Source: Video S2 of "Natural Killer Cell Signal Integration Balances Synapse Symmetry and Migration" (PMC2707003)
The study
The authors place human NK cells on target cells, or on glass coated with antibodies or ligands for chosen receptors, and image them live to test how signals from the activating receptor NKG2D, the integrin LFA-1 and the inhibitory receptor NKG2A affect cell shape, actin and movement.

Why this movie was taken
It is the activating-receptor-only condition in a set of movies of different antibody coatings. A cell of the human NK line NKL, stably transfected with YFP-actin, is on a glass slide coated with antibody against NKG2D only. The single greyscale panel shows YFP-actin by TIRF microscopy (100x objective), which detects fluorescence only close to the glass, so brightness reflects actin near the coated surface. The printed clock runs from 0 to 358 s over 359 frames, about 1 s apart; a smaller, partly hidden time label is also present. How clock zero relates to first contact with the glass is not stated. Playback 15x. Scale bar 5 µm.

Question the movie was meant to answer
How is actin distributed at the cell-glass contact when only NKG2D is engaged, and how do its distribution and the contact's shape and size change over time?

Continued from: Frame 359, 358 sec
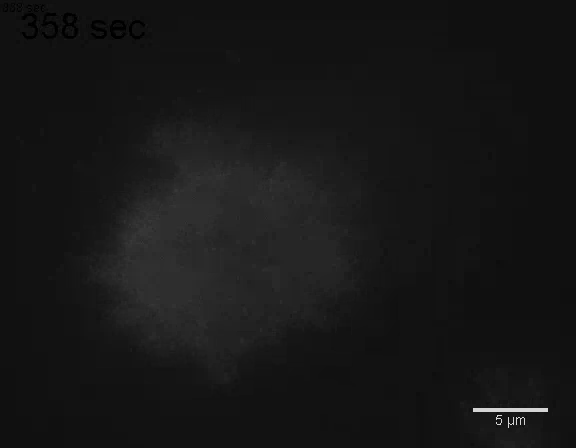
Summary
NKG2D can activate actin assembly, in other work through DAP10, PI3K and Grb2–Vav1. On anti-NKG2D alone, this NKL cell began with scattered actin foci and radial bundles (0 s), which it merged into a mesh under most of its footprint by about 51 s. From 53–55 s it cleared actin from an off-centre zone while the contact kept spreading. The clearing enlarged and left a ragged annulus by 75–83 s, and this band moved outward with the margin, probably because filaments were lost centrally while assembly continued near the rim. Smooth leading edges formed locally. One lower arc advanced at 84–94 s, stalled, and largely disappeared by 121 s as a new band closed the ring behind it. The ring stayed closed from about 128 s, with a clearing of 11–12 µm; spreading slowed after about 136 s and remodelling continued by sector. After about 256 s the signal became dim and blurred and the contact drew in slightly. At 344–346 s everything in the field brightened, nearly threefold in the cell, probably from an optical adjustment. The rim stayed only slightly brighter than the centre, so the ring's late fate is uncertain.

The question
With NKG2D engaged alone, contact actin changed from scattered foci (0 s) to a mesh (51 s), then to an uneven peripheral ring around an actin-poor centre (83, 121 and 166 s). The dense contact grew from about 80 µm² at 51 s to 150 µm² at 83 s and 240 µm² at 136 s, reaching about 18 µm across. Scattered spots already spanned nearly 20 µm at 0 s, but mostly because of a few far to one side; about a third of the later contact lies beyond that first outline. So the cell both filled in and spread. It reached a plateau near 260 µm² at 211 s and ended near 195 µm². The movie answers clearly for this cell to about 256 s, and only partly afterwards. In the companion movies, one cell on anti-NKG2A kept a contact near 135 µm² with no ring, and one on anti-LFA-1 spread to about 100 µm² without a cleared centre and later elongated. These single cells support a role for NKG2D in ring formation, and other work found NKL rings on anti-NKG2D without LFA-1 (PMC3172219).

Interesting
1. Actin in the band moves outward, not inward, most clearly at 90–135 s, as the clearing opens behind it. This resembles the outward edge assembly and absent retrograde flow reported in other NK cells (PMC5835143). I am confident of the direction, less of the cause: assembly could travel as a wave, or network could be carried with the edge. Photobleaching marks across the band would separate these; a membrane marker would test whether the clearing is partly membrane lifting.

2. The lower arc is lost and replaced by a band 3–4 µm inside it (84–121 s), while neighbouring sectors advance. The sequence is clear, but whether the arc lost assembly or adhesion is unknown. Imaging membrane–glass separation with and without ICAM-1 would test adhesion.

3. Actin puncta appear in the cleared centre (about 130–250 s). Many are brief, but two stay fixed for at least 95 s. They could mark endocytosis, stable actin foci, close contacts or specks on the glass. My confidence is low because they are faint. Two-colour TIRF with clathrin, a granule marker and membrane dye, plus Arp2/3 inhibition, would distinguish these.

